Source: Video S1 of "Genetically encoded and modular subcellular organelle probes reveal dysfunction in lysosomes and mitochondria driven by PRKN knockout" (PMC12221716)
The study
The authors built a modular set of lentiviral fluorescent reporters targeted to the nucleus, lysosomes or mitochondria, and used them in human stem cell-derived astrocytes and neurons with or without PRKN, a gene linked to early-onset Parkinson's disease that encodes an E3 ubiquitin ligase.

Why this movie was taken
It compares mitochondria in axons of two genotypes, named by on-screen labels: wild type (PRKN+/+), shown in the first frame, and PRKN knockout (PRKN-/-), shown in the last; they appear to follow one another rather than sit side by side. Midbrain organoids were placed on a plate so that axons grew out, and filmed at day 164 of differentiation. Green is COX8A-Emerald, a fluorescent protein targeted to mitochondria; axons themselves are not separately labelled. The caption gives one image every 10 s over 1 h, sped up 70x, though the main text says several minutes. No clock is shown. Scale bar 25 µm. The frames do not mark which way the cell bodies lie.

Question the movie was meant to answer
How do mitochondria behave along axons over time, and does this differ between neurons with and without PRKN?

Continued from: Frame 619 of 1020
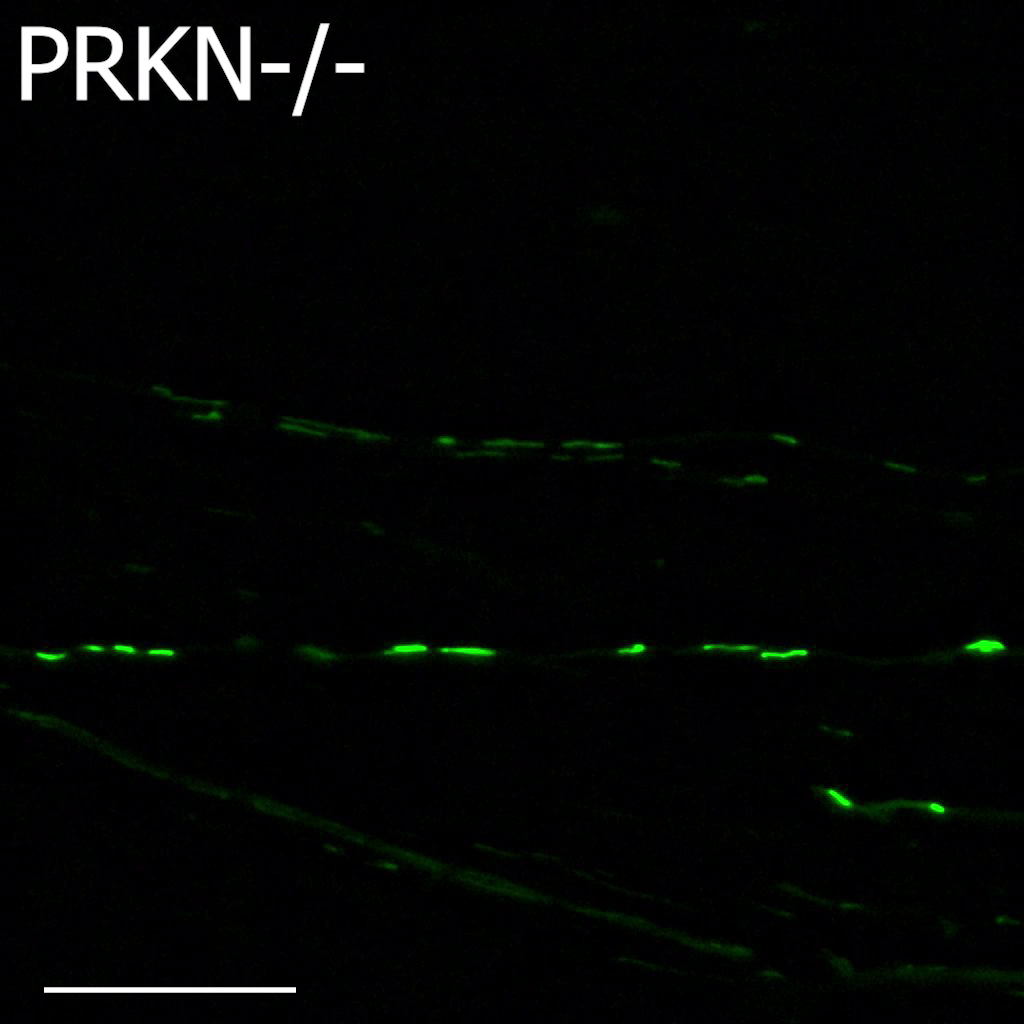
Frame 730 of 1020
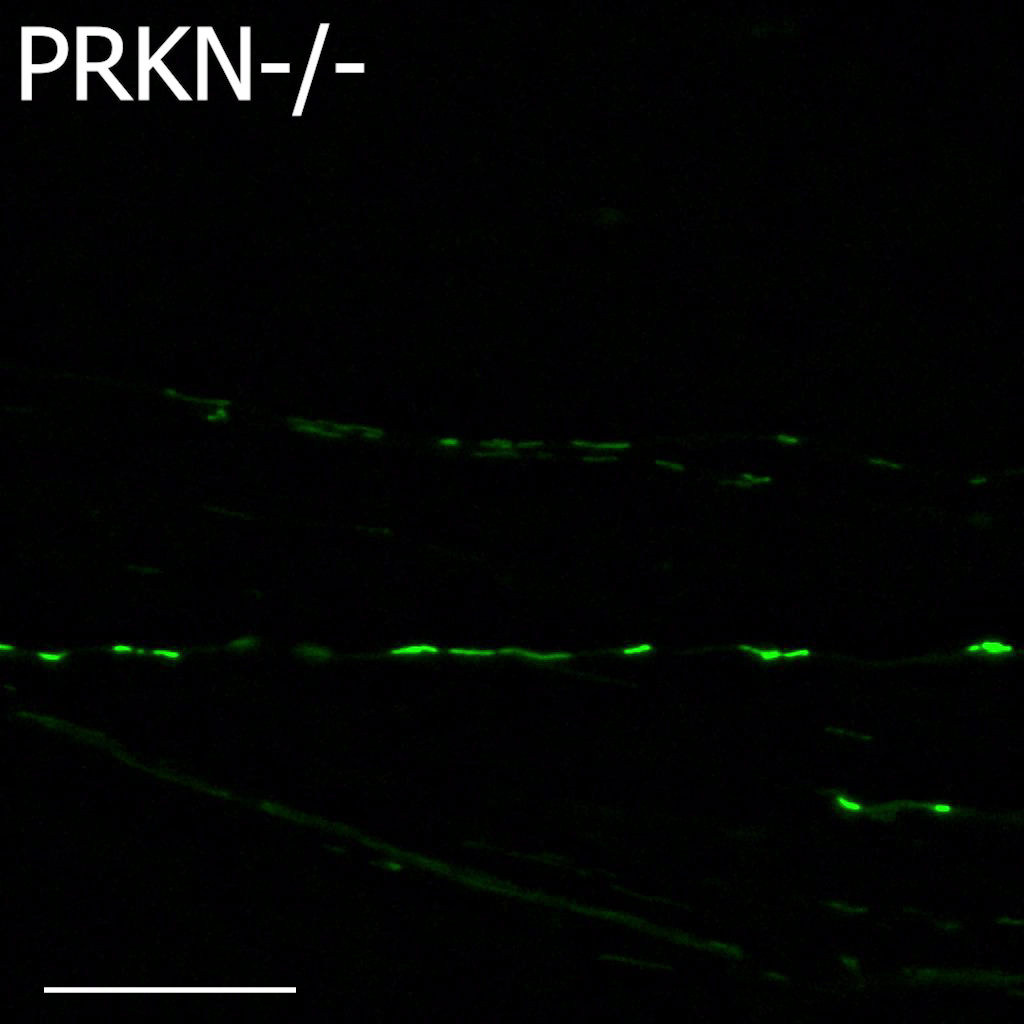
Axons without parkin now carry several mitochondria over long distances, so long-range transport does not require parkin. In the central axon, a thin rod leaves a docked rod, slides about 5 µm to a compact body and pauses beside it. It then passes to the other side while that body stays put, and reaches the narrow-gap pair, about 20 µm from its start. Behind it, two small mitochondria leave the far cluster in turn and cross about 15 µm the same way to the docked rod, the second faster. Thin material then extends past that rod. Beyond the pair, the small mitochondrion that had lined up with a rod also runs about 10 µm this way, past a docked rod to the edge of view.

Other small mitochondria cross the opposite way, and faster. One is seen in turn just past the pair, past the compact body and past the docked rod, probably a single traveller covering over 30 µm in about 10 frames. Another then crosses most of the way to the cluster. The axon therefore runs two-way traffic, with pauses beside docked mitochondria suggesting brief capture or crowding. Without soma position, kinesin and dynein cannot be assigned.

The pair closes and reopens, still favouring reversible contact. Two fields cannot establish a genotype difference.

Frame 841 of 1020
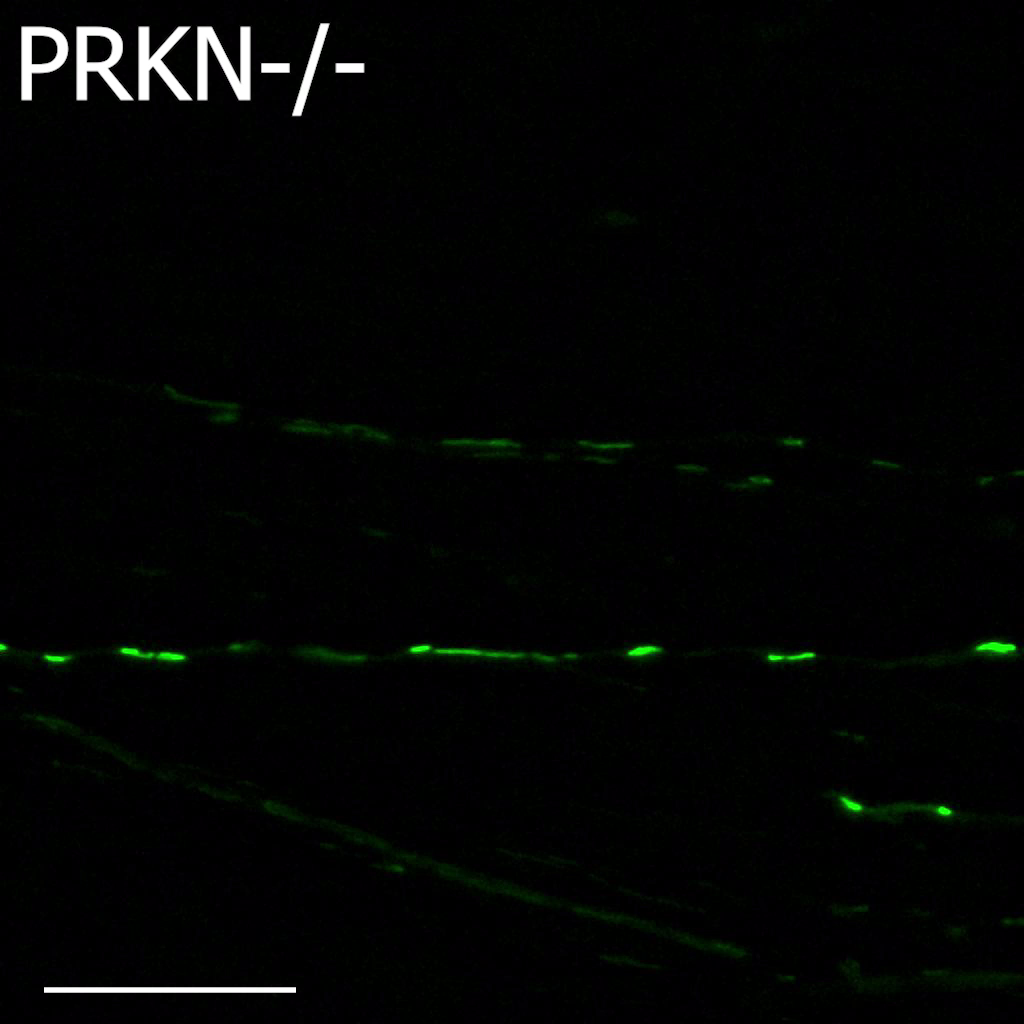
Axons without parkin keep carrying mitochondria over long stretches. In the central axon, the thin material noted at the docked rod breaks into at least two small travellers, which reach the compact body one after the other. The body broadens, and later a small mitochondrion emerges on its far side and advances about 3.5 µm towards the narrow-gap pair. Passage alongside is possible, but so is brief fusion followed by release of a fragment. In other cell types transient fusion exchanges mitochondrial contents, and models propose that passing mitochondria renew docked ones this way (PMC8216566).

The far member of the pair, a rod of about 4.5 µm, draws out a thin tail, which separates, moves on about 5 µm and merges with a dim body, leaving a 2 µm body behind. Motor pulling with Drp1-mediated fission fits, as does parting of two overlapping mitochondria. The pair again rejoins.

Traffic remains bidirectional within this single axon: near the edge of view, a small mitochondrion passes a docked rod the opposite way and joins the next rod within a few frames. In the parallel rows, one rod steps about 2 µm that way too, and a compact body lengthens until it meets its neighbour. A genotype effect still cannot be judged.

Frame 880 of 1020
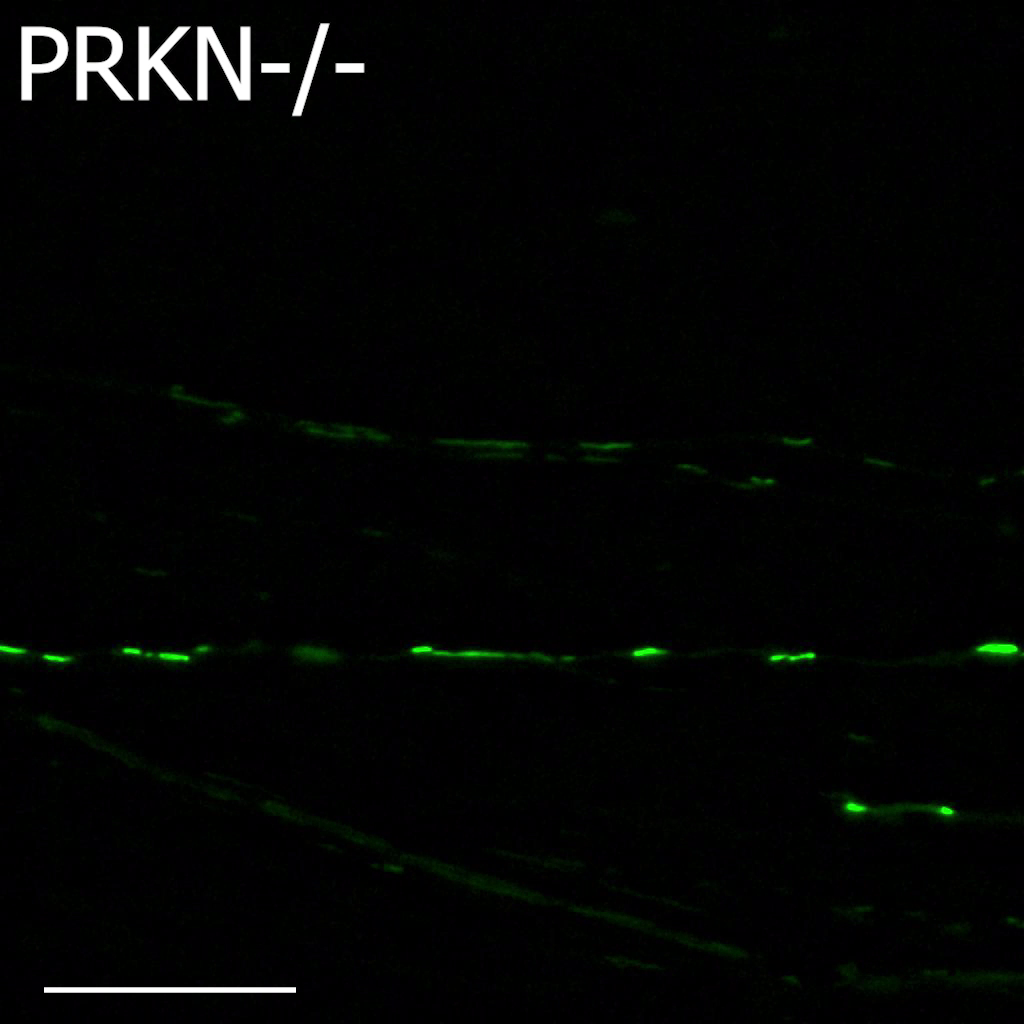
Axons without parkin mostly show short-range movement, but one small mitochondrion crosses much of the central axon in a fast run. It appears between a dim body and the narrow-gap pair, touches the pair, is lost against it, then is seen just past the compact body and next past the docked rod, heading for the far cluster. If these are one traveller, it covers about 50 µm in some 22 frames, with bursts of about 15 µm between successive views, roughly 1 µm/s if frames are about 7 s apart. That is within reach of motor-driven transport and is opposite to most earlier, slower travellers.

Beyond the pair, a small mitochondrion parts from a dimmer one and advances about 4 µm in the direction of those slower travellers, slowing before the next bright rods. Just past those, a rod backs in from the edge of view by about 2.4 µm the opposite way. Opposing motion in one axon implies that kinesin and dynein are probably both available there.

The thin link between the bright rods breaks up, leaving a dot between them, which fits fission or a stretched bridge thinning. The small mitochondrion that had approached the pair stays beside it, and the parallel rows remain essentially docked. None of this separates the genotypes.

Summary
Neurons supply distant axon with mitochondria, seen here through matrix COX8A-Emerald. In other neurons, kinesin and dynein move them along microtubules while anchors hold most in place, and fusion and fission remodel them. The rhythm at which the images change fits one image every 10 s played at 70x, so each frame is probably about 7 s and each genotype about 1 h.

In wild-type axons (frames 1–505), most mitochondria stayed docked or crept a few micrometres. A 20 µm stretch parted by frame 112. Long runs recurred: about 10 µm into the field (17–31), about 30 µm (135–167), and about 25 µm the opposite way in another axon (393–409). A far-side stretch split near frame 327, and its halves ran in opposite directions. Another mitochondrion merged with a docked body by 445. Local movement then resumed.

A separate PRKN-/- field follows from frame 508. Most mitochondria were again docked, and neighbours joined and parted. One central axon carried repeated runs both ways, including about 20 µm by frame 720 and probably about 50 µm the other way (857–879). Runs continued to the end, for example about 15 µm between frames 899 and 916. Motors are inferred, and outward and returning traffic cannot be distinguished.

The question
The movie answers the first half clearly and the second only weakly. Mitochondria are mostly docked in both genotypes, with short bidirectional shifts, repeated long runs, and apparent joining and parting (wild type, frames 17–505; knockout, frames 517–1020). Parkin is therefore not required for docking, long runs or shape change, and the knockout axons show no obvious transport arrest, fragmentation or hyperfused network.

Whether rates, lengths or numbers differ remains unanswered. Each genotype has one field, most knockout runs come from one bright axon, and axon density, focus and possibly reporter expression differ, so faint, fast travellers are easier to see in the knockout. Nothing reports membrane potential or mitophagy, so parkin's damage response was not tested. Kymographs from many axons and differentiations would be needed.

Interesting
First, docked mitochondria in the knockout axon may act as relays. Two small travellers reached a compact body (about frames 765 and 790), the body broadened, and a small mitochondrion later emerged beyond. The narrow-gap pair also repeatedly joined and parted as others passed. Brief fusion with exchange of contents is possible and has been proposed to maintain axonal mitochondria (PMC8216566); passage alongside is equally plausible. Confidence is low. Photoactivating matrix GFP in the traveller would show transfer.

Second, the same axon seems to have a fast and a slow direction. Small mitochondria crossed towards the far cluster in bursts of up to about 15 µm in two frames (roughly 1 µm/s), whereas most clear runs the other way took about 15–40 frames for 10–15 µm (about 0.05–0.15 µm/s). Different motors, cargo size or crowding could explain it. The contrast is well supported in this axon only; marking the soma and depleting kinesin or dynein would test it.

Third, mitochondria in a probable wild-type swelling clumped and reopened repeatedly (frames 112–505) without leaving. The swelling could be a synaptic bouton, a site of microtubule disorder or early axonal damage. I am fairly sure of the remodelling but not of the swelling's identity. Membrane, synaptophysin and tubulin markers, with TMRM for membrane potential, would tell, ideally compared across genotypes.

